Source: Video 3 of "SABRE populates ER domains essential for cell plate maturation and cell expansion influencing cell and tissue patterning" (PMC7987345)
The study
The authors delete the single SABRE gene in the moss Physcomitrium patens with CRISPR-Cas9, by inserting a cassette of stop codons, and use live imaging to ask what the gene does in cell growth and division.

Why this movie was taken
It follows gametophores, the leafy shoots of the adult moss, which expand by diffuse growth, unlike the tip-growing protonemal filaments they emerge from. The leaf-like structures on a gametophore are called phyllids; rhizoids are filaments that grow from its base. Left panel: wild type. Right panel: sabre null mutant. Plants grow in microfluidic imaging devices in liquid medium under continuous light. This is colour brightfield with no fluorescent marker. Each image is an extended-depth-of-focus picture made from a Z-stack, taken every hour; the printed clock runs from 0 to 80 hours. Some frames in the file are repeats. Scale bar 20 µm; playback 5 frames per second.

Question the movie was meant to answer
How do the phyllids and their individual cells change in size and shape over time in each genotype?

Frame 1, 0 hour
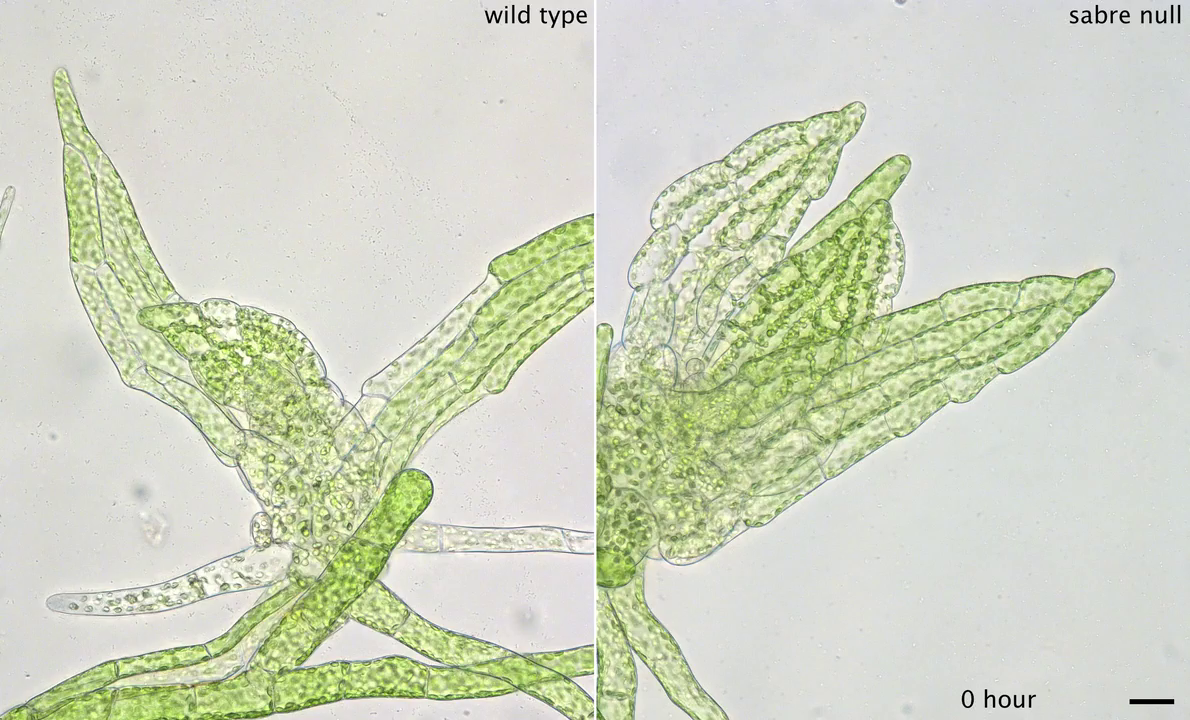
Each gametophore is a young leafy shoot whose apex produces phyllids, blades mostly one cell thick, so nearly every cell can be followed without a marker; chloroplasts and wall outlines provide the contrast. In moss phyllids, cells divide early and then expand diffusely: turgor stretches the wall over much of its surface, and the wall's mechanical anisotropy, usually attributed to oriented cellulose, channels that stretch into length. The neighbouring protonemal filaments instead add wall at their tips. In flowering plants, SABRE relatives are needed for normal diffuse expansion, so the test is whether moss cells without SABRE enlarge less, or in the wrong direction.

At the start, both genotypes have already made phyllids with elongated cells in lengthwise files, so the mutant can establish a blade and a long axis. The wild type holds slender, pointed phyllids around a compact younger one curled over the apex, with a pale, chloroplast-poor filament at the base, probably a rhizoid. The mutant's phyllids overlap, and the margin cells of its palest one bulge outward, with chloroplasts lining the walls around clear interiors, probably large vacuoles. That bulging may reflect poorly restrained widening, but phyllid age and viewing angle differ, and one frame cannot reveal growth rate.

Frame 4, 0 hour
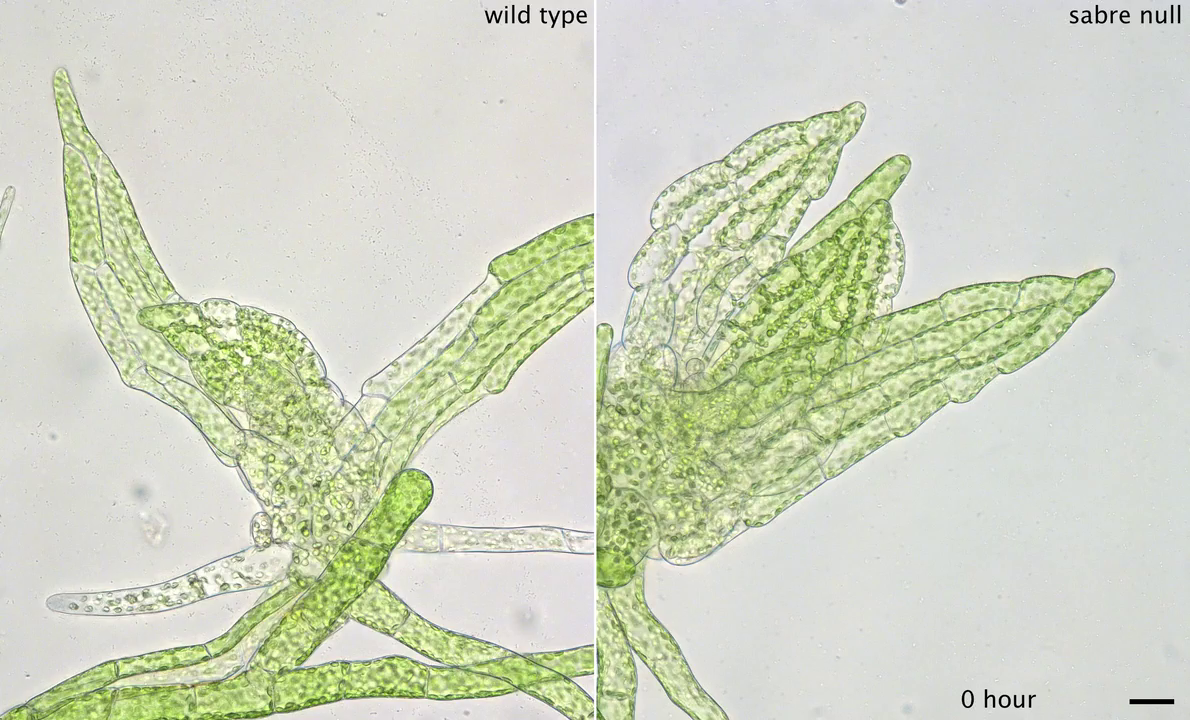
Neither gametophore has advanced in biological time: the clock still reads 0 hour, and even individual chloroplasts, which would be expected to shift somewhat within an hour in living cells, keep the same positions. This is the starting image held, so the lack of growth says nothing about expansion in either genotype.

The baseline does call for more caution about the bulging I noted in the mutant. Wild-type margin cells also jut out where one cell meets the next, forming a clear shoulder on the larger phyllid, and a toothed margin is normal in this moss. A projecting margin cell is therefore not in itself a sign of lost SABRE. The more telling test will be whether the same cells in each genotype gain length or width as the hours pass.

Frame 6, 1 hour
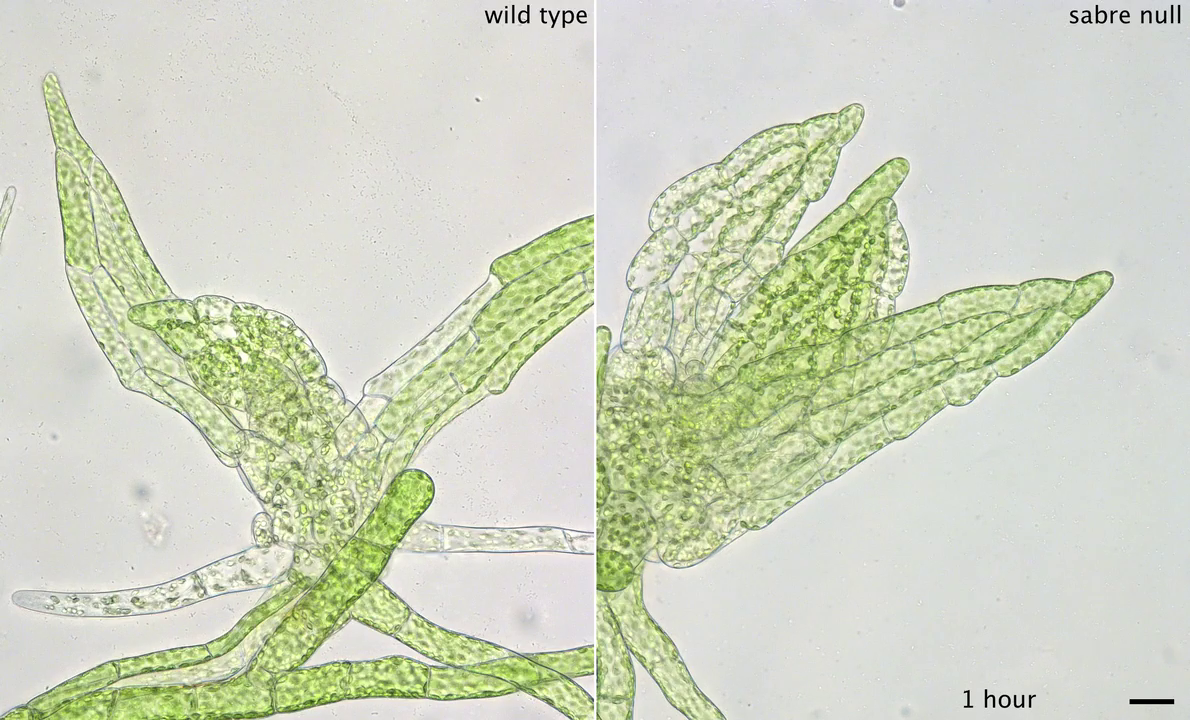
The clearest growth in this first hour is tip growth. The pale filament at the wild-type base advances by roughly 15 µm while keeping its width and its chloroplast-poor end, as expected if vesicles deliver new wall mainly to the apex. This supports the rhizoid identification. The blunt, chloroplast-rich filament crossing the base does not measurably extend, so not every filament is growing.

Diffuse expansion is harder to see. The wild-type outer phyllid and the young one over the apex move outward together by a few micrometres. Expansion of the young tissue could be pushing them apart, but some of this is tilting, because the outer phyllid's cells keep nearly the same proportions. In the mutant, the three exposed phyllid tips barely move, but a younger phyllid tucked against the central one pushes its tip up by about 3 µm, so mutant tissue is growing too. One hour is too short to compare rates.

Chloroplasts do shift in both genotypes. In the mutant's pale phyllid they spread somewhat over the formerly clear interiors, perhaps by light-driven relocation, so those clearings were not a fixed feature of the cells.

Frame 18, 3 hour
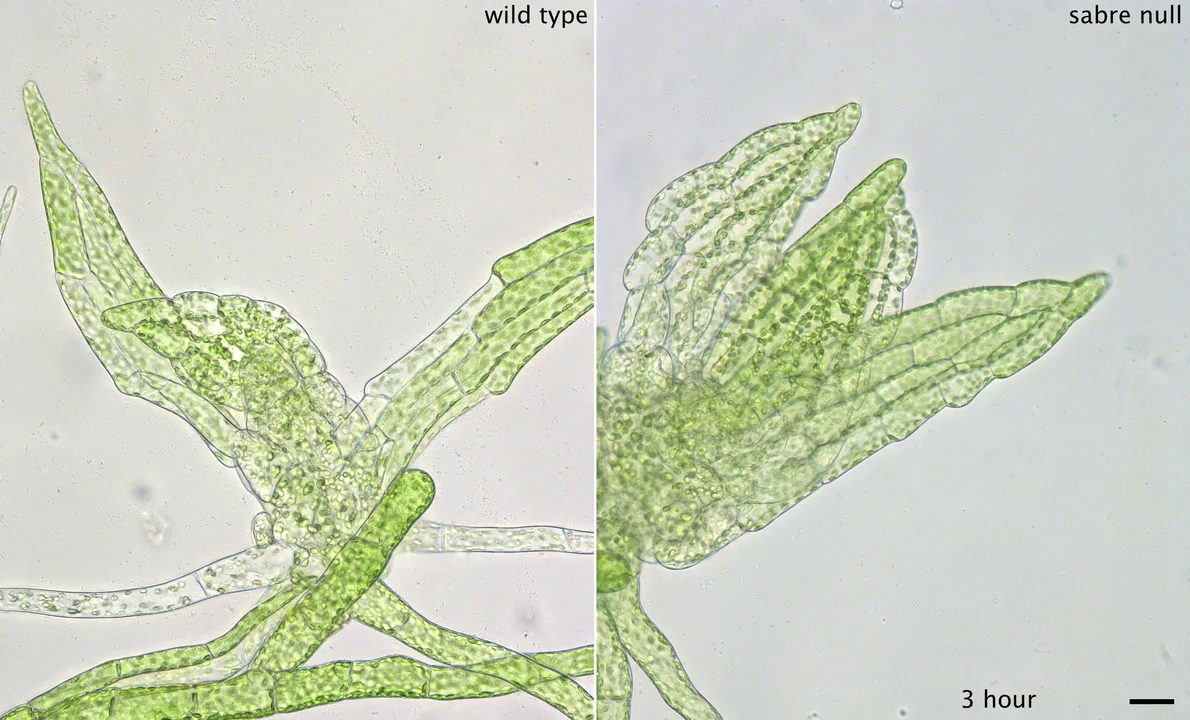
The young wild-type phyllid is expanding while the older one beside it mainly swings aside. The young blade's tip advances about 12 µm away from its attachment near the apex. Its tip cell and the margin cell behind it are already longer than at the start, by roughly 5 µm each, so turgor-driven stretching contributes and the advance is not only unfolding. The outer phyllid shifts about 9 µm at its tip without measurable lengthening, which strengthens the view that its growing neighbour is pushing it.

The rhizoid's tip leaves the field by 2 hours, so tip growth continues. An oblique line now crosses the filament behind it, possibly a new cross wall, which would mean the tip cell divided while extending.

The mutant's three exposed phyllid tips share only a slight drift, with no clear elongation. The phyllid tucked behind the central one is the mutant's growing organ: its tip climbs about 6 µm in these two hours, roughly half the wild-type blade's advance, and its margin moves out by about 4 µm through widening or tilting. Chloroplasts in the central region settle into rows along the lengthwise walls, so these cells are still actively positioning organelles.

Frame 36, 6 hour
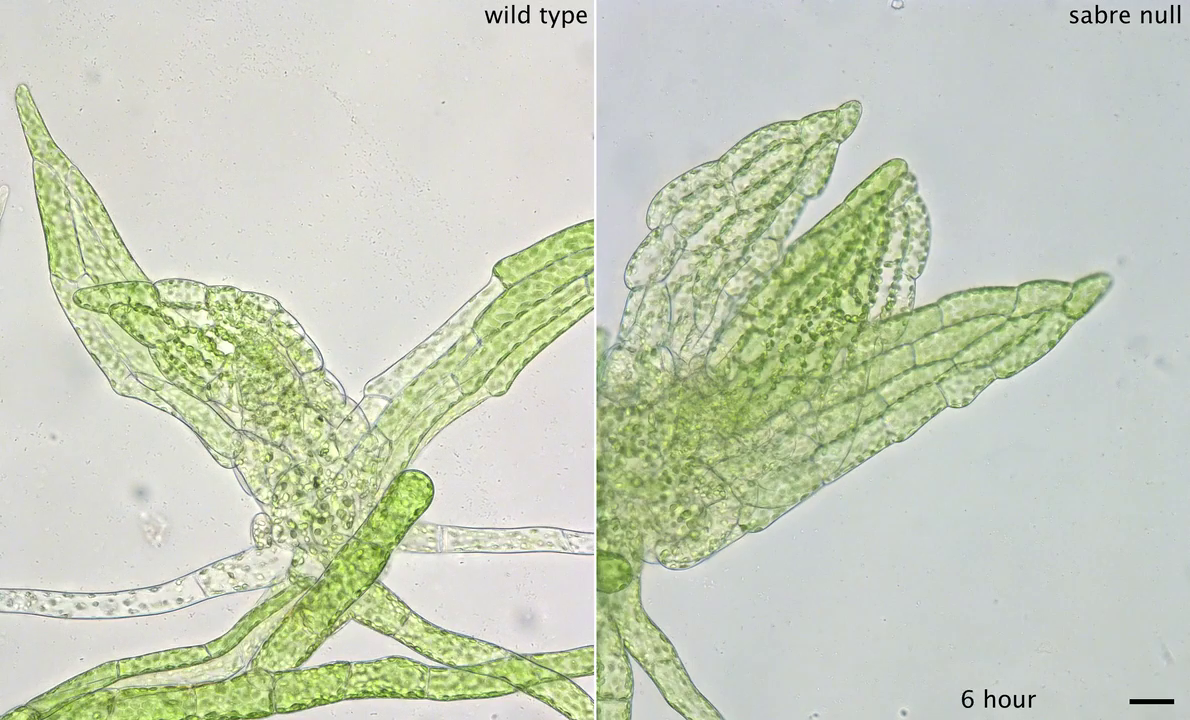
The young wild-type phyllid keeps expanding and uncurling from over the apex, the steadiest growth in view. Its tip advances about 15 µm in three hours, near its earlier pace, and its curved margin moves outward too. Its tip cell lengthens by about 4 µm and the margin cell behind it by about 2 µm, so cells along the blade share the growth rather than the tip alone. The older phyllid's tip shifts only about 4 µm as the young blade slides across it. That weakens my idea that pushing explains its movement.

The mutant's three exposed phyllid tips stay almost still, and their cells gain no measurable length. The partly hidden phyllid is the exception: its tip rises about 8 µm, its margin moves out by roughly another 5 µm, and its margin cell has lengthened slightly since the start, from about 35 to 39 µm. Mutant cells can therefore still expand along the blade, at about half the wild-type blade's pace here. This phyllid may be the fairer match for the young wild-type blade, because older phyllids may have nearly finished expanding.

The oblique line across the wild-type rhizoid stays put, supporting a cross wall.

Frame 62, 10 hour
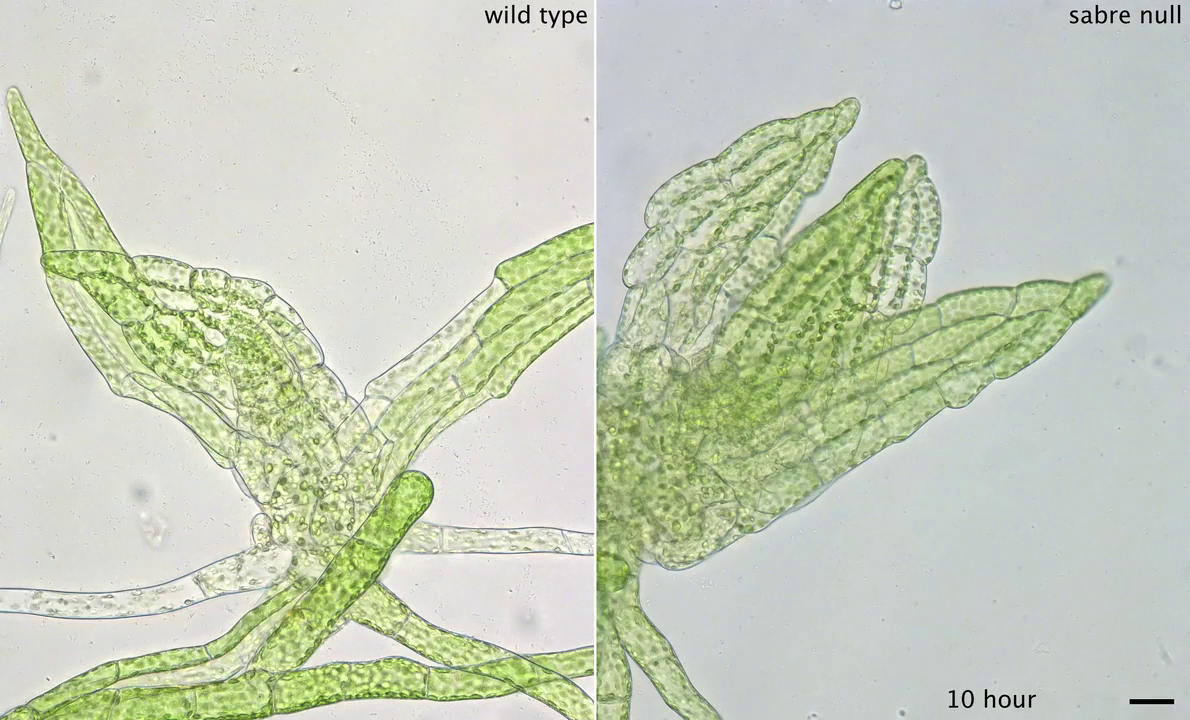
The young wild-type phyllid continues to expand, and its growth appears mainly directed along the blade. Its tip advances about 22 µm in four hours, at least as fast as before, and now reaches the far edge of the older phyllid. The margin near its base hardly moves, so the displacement accumulates toward the tip, as expected if cells along the blade lengthen; the margin cell behind the tip cell has grown from about 24 to 29 µm, with some uncurling added. The older phyllid's tip shifts only about 4 µm, consistent with a nearly finished organ.

In the mutant, the partly hidden phyllid is the one still growing. Its tip emerges just past the central phyllid's tip, and its margin moves out by about another 5 µm, revealing files of elongated cells. Mutant tissue can therefore still extend an organ, but its advance, about 9 µm or a little over 2 µm per hour, is less than half the wild-type blade's, and its exposed margin cell no longer lengthens measurably. The ages are not matched, so this is only a hint of reduced expansion. The mutant's three exposed tips remain still.

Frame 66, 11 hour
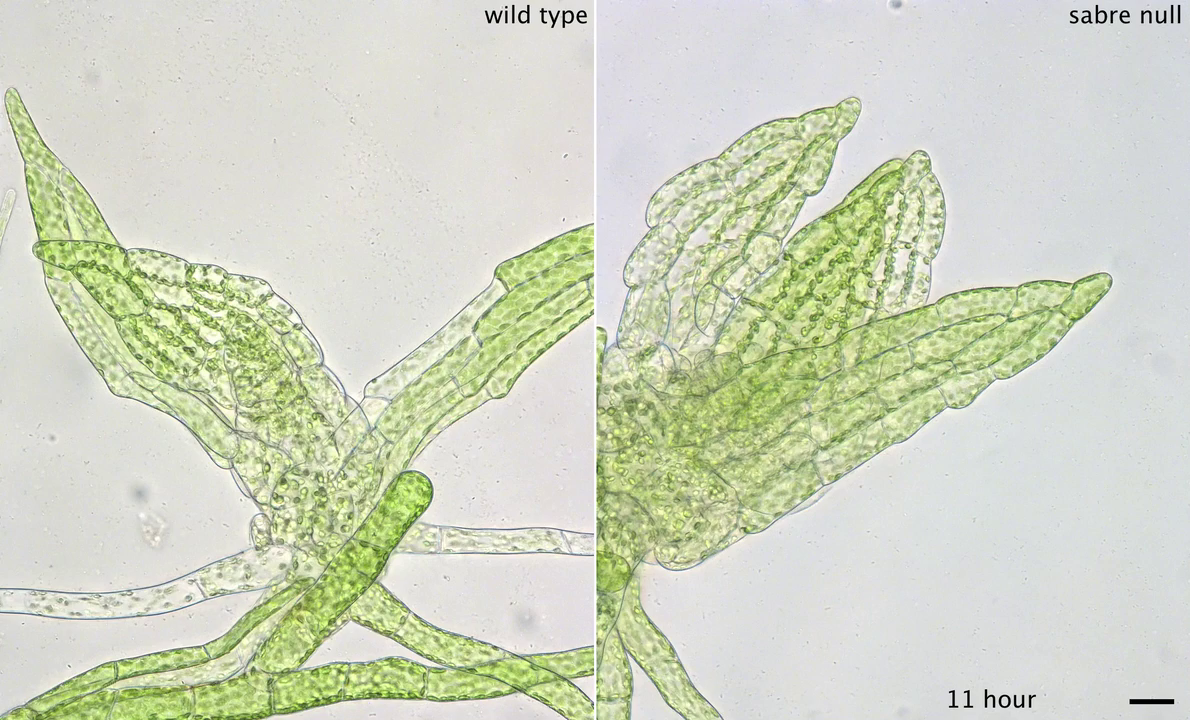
In the mutant, the partly hidden phyllid advances about 3 µm this hour, but its exposed cells are not visibly stretching. Its tip and the notch below its outer margin cell shift together by about the same amount, so this part of the blade is being carried outward. The movement probably comes from expansion or division nearer the base, or from unfolding. In moss leaves generally, cells mature from tip toward base. This also qualifies my earlier reading of its outward margin as possible widening.

The sharper image shows that its tip cell and adjoining files overlap the central phyllid, so some chloroplast rows I assigned to the central blade may belong to this younger one.

The young wild-type blade's tip advances about 4 µm past the older phyllid's edge, while its basal margin hardly moves, again suggesting extension along the blade. The gap between genotypes is narrower this hour, but one interval is too short to revise the trend.

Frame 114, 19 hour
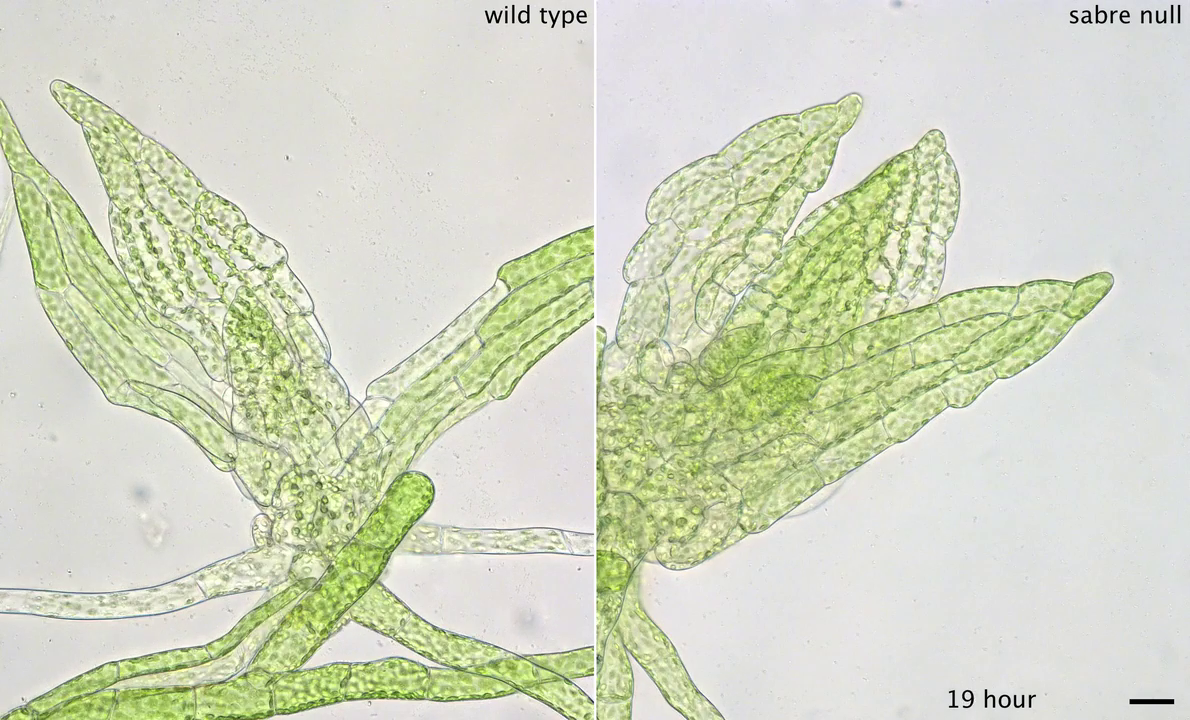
The young wild-type phyllid swings free of its older neighbour and keeps growing. Between 13 and 15 hours its tip moves about 45 µm, most of it within the first hour, while the older phyllid tilts outward; a shift that sudden is probably the release of two blades pressed together rather than growth, so contact between them matters more than I allowed at 6 hours. After release, the tip still moves about 20 µm farther from the blade's base by 19 hours. That is close to 5 µm per hour and fits continued diffuse elongation, perhaps with some straightening.

The mutant's partly hidden phyllid also extends, its tip advancing about 12 µm over the eight hours and its margin moving outward by roughly half that. Its pace has eased to near 1.5 µm per hour, about one-third of the wild type's, and its exposed margin cell stays close to 40 µm long, so the advance comes from tissue nearer its base; ages are unmatched. The older exposed tips stay still.

Dense, chloroplast-rich young tissue becomes distinct near both apices, probably the next phyllids, suggesting that mutant organ initiation continues despite slow expansion.

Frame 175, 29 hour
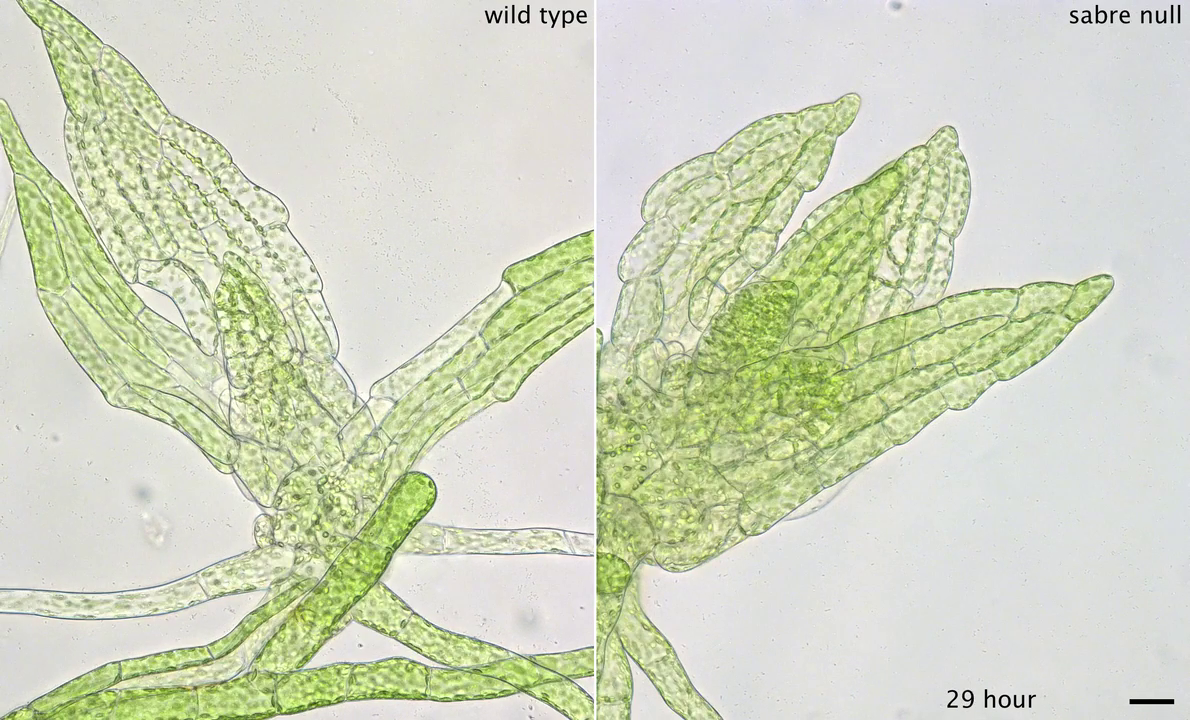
The young wild-type phyllid elongates through expansion spread along its blade. Its basal margin advances least, about 4 µm, successive margin teeth move about 12, 18 and nearly 30 µm, and the tip moves nearly 40 µm by 27 hours before leaving the field. The margin cells between neighbouring teeth lengthen by 30–40%, one from about 27 to 38 µm, now direct evidence that cells within the blade elongate rather than being merely carried outward. As the blade broadens, chloroplasts spread from rows along the walls across the cells, and a gap opens beside the static older phyllid.

The mutant's expanding phyllid slows, its tip advancing only about 7 µm in ten hours. Its exposed margin cell keeps the length of about 40 µm and the width of about 10 µm it already had at 19 hours, and the older tips stay still, so this organ is finishing growth at a smaller size. Yet the dense young phyllids near the mutant apex enlarge clearly, one by perhaps 20–25 µm, at least matching the next wild-type phyllid's roughly 15 µm. Early organ growth may therefore be largely spared without SABRE, with the deficit arising later, when cells expand; overlap and unmatched ages keep this tentative.

